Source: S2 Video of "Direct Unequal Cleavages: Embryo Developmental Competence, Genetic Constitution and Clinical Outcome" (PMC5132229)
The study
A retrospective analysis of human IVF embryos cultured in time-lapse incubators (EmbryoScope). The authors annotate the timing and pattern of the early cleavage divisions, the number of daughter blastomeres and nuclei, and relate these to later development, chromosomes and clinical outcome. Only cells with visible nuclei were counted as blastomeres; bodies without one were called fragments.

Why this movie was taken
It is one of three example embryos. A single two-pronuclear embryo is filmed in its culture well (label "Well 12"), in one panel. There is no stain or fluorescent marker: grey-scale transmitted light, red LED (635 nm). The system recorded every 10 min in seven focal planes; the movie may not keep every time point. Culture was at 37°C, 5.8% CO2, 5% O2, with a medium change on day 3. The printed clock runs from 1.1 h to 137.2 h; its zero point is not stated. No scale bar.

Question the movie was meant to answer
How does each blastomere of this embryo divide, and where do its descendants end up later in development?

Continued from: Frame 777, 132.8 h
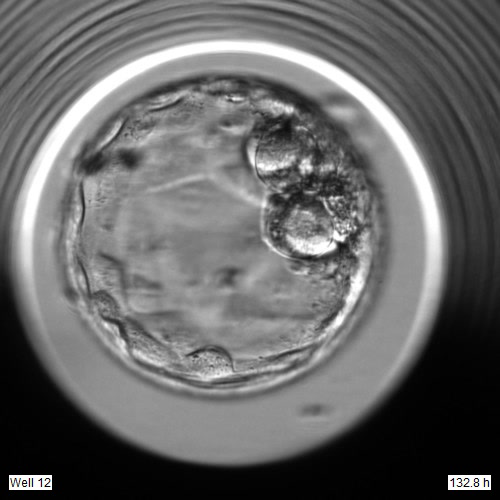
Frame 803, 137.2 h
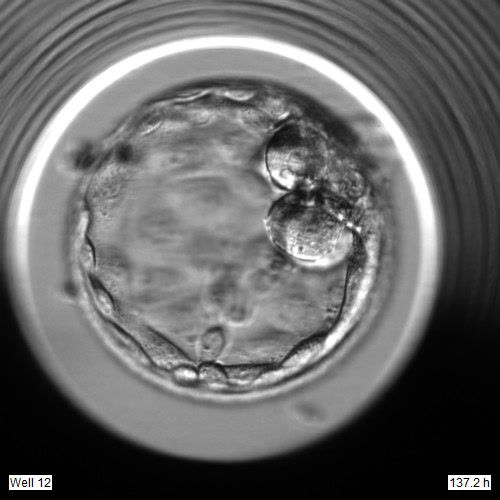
The blastocyst has stopped enlarging. It pulled in by a few per cent just after 132.8 h, stayed near that width until about 136 h and is slightly smaller again by 137.2 h. Leakage or contraction now offsets fluid entry, and several lower-wall trophectoderm cells bulge inward, consistent with reduced stretch.

The domed cell there was replaced between 132.8 and 133.1 h by two bodies, a compact round cell on the wall and a second body on its cavity side. The second then became a stalked oval with a dark central spot, and by 137.2 h compact cells sit at its base. One becoming two within 20 min favours the mitotic rounding I proposed, with one daughter displaced inward, but no furrow was caught and the spot is not definitely a nucleus. The change came with the small contraction, so extrusion or blebbing remains possible.

The two large units stay rounded and separated by a cleft, without cohering into a recognisable inner cell mass. Shifting outlines within the lower one suggest overlapping cells more than engulfment. Clear spheres beside the upper unit at 136.5 h, no longer evident at 137.2 h, may be blebs. The cavity strands have also faded.

The embryo can thus cavitate and expand despite its five-cell second cleavage, with excluded material still outside the lower-right wall. That material probably includes the undivided lower cell descended from the three-way division; the origin of the large units inside is unproven.

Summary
A fertilised human egg cleaves using maternal stores, then adhesion, polarity and ion-driven fluid transport turn its cells into a blastocyst. Pronuclei were first recognisable at about 9 h and gone by 26.9 h, and the zygote had made two similar cells by 29.2 h. Both blastomeres furrowed at about 41.6 h and settled into five large cells by 43.3 h, three of them smaller and with visible nuclei, which points to one three-way and one two-way division. Another wave began at about 55 h, a late division followed at about 62–64 h, and more came near 77 h.

Central cells had compacted by 84.9 h, while several large cells stayed outside at 90.6 h. A cavity formed from about 100 h and dipped near 105–106 h. From 112.6 h growth was interrupted by repeated contractions, with the cavity smallest near 121 h. Fast expansion from 124.5 h thinned the zona, was broken by a 9% loss of width at 127.1–127.8 h, and peaked near 132.8 h. The embryo ended roughly 35–40% wider at 137.2 h than at 113.0 h, with an epithelial wall, two large rounded units, and no recognisable compact inner cell mass.

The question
The movie answers this largely for the early divisions. The first was two-way (29.2 h). At the second, both blastomeres divided almost together (41.6–41.9 h) into five cells: nuclei in all three nearer, smaller cells (43–53 h) make anucleate fragments unlikely. Which two-cell blastomere divided in three is inferred only from size. The lower of these three divided two-way at 54.9–55.3 h, and the upper left one probably at 62–64 h. Later divisions were hidden by overlap.

One descendant can be followed: the lower left daughter born near 55 h kept its outline against the zona, did not visibly divide, stayed outside compaction (84.9–96 h) and was flattened into a crescent, probably part of the material still outside the lower-right wall at 137.2 h. A nucleated right-hand cell was also excluded (to at least 123 h), its parent unknown. Other cells built the trophectoderm or remained as large units inside. Chromosomes were not seen.

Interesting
1. Large cells persist within and outside an expanding blastocyst. The excluded right-hand cell showed a nucleus until 87.5 h and again from about 101 h, and one inside showed one from about 124 to 126.5 h; neither visibly divided. Abnormal division products may slow or arrest and so fail to compact. Excluded cells from other embryos had lost many chromosomes, as tripolar mitosis predicts (PMC5575028). Confidence is moderate about slow division, low about identity inside. Staining for NANOG, GATA3, cleaved caspase-3 and DNA, plus single-cell sequencing of these cells and the trophectoderm, would test it.

2. Expansion came in pulses: sudden losses of about 3–9% of width at about 112.6, 117, 119–120, 122–123, 124.5, 127.5, 129.5 and 133 h, with refilling between most of them. Weakly adhering or excluded cells may leave a leaky wall, or rapid stretch may trigger contraction. Repeated collapse goes with lower euploidy rates elsewhere (PMC10546075). Confidence is high for the cycles, low for cause. Live membrane and actomyosin imaging, with dextran leakage or gentle contraction inhibitors, could establish the order.

3. Nucleolar precursor bodies clustered unevenly between the pronuclei at 25.8 h. Poor chromatin clustering might have caused segregation errors before the abnormal second cleavage. Confidence is moderate for the asymmetry, very low for the link. Live chromatin and centrosome imaging across many zygotes, followed by single-cell sequencing, would test it.

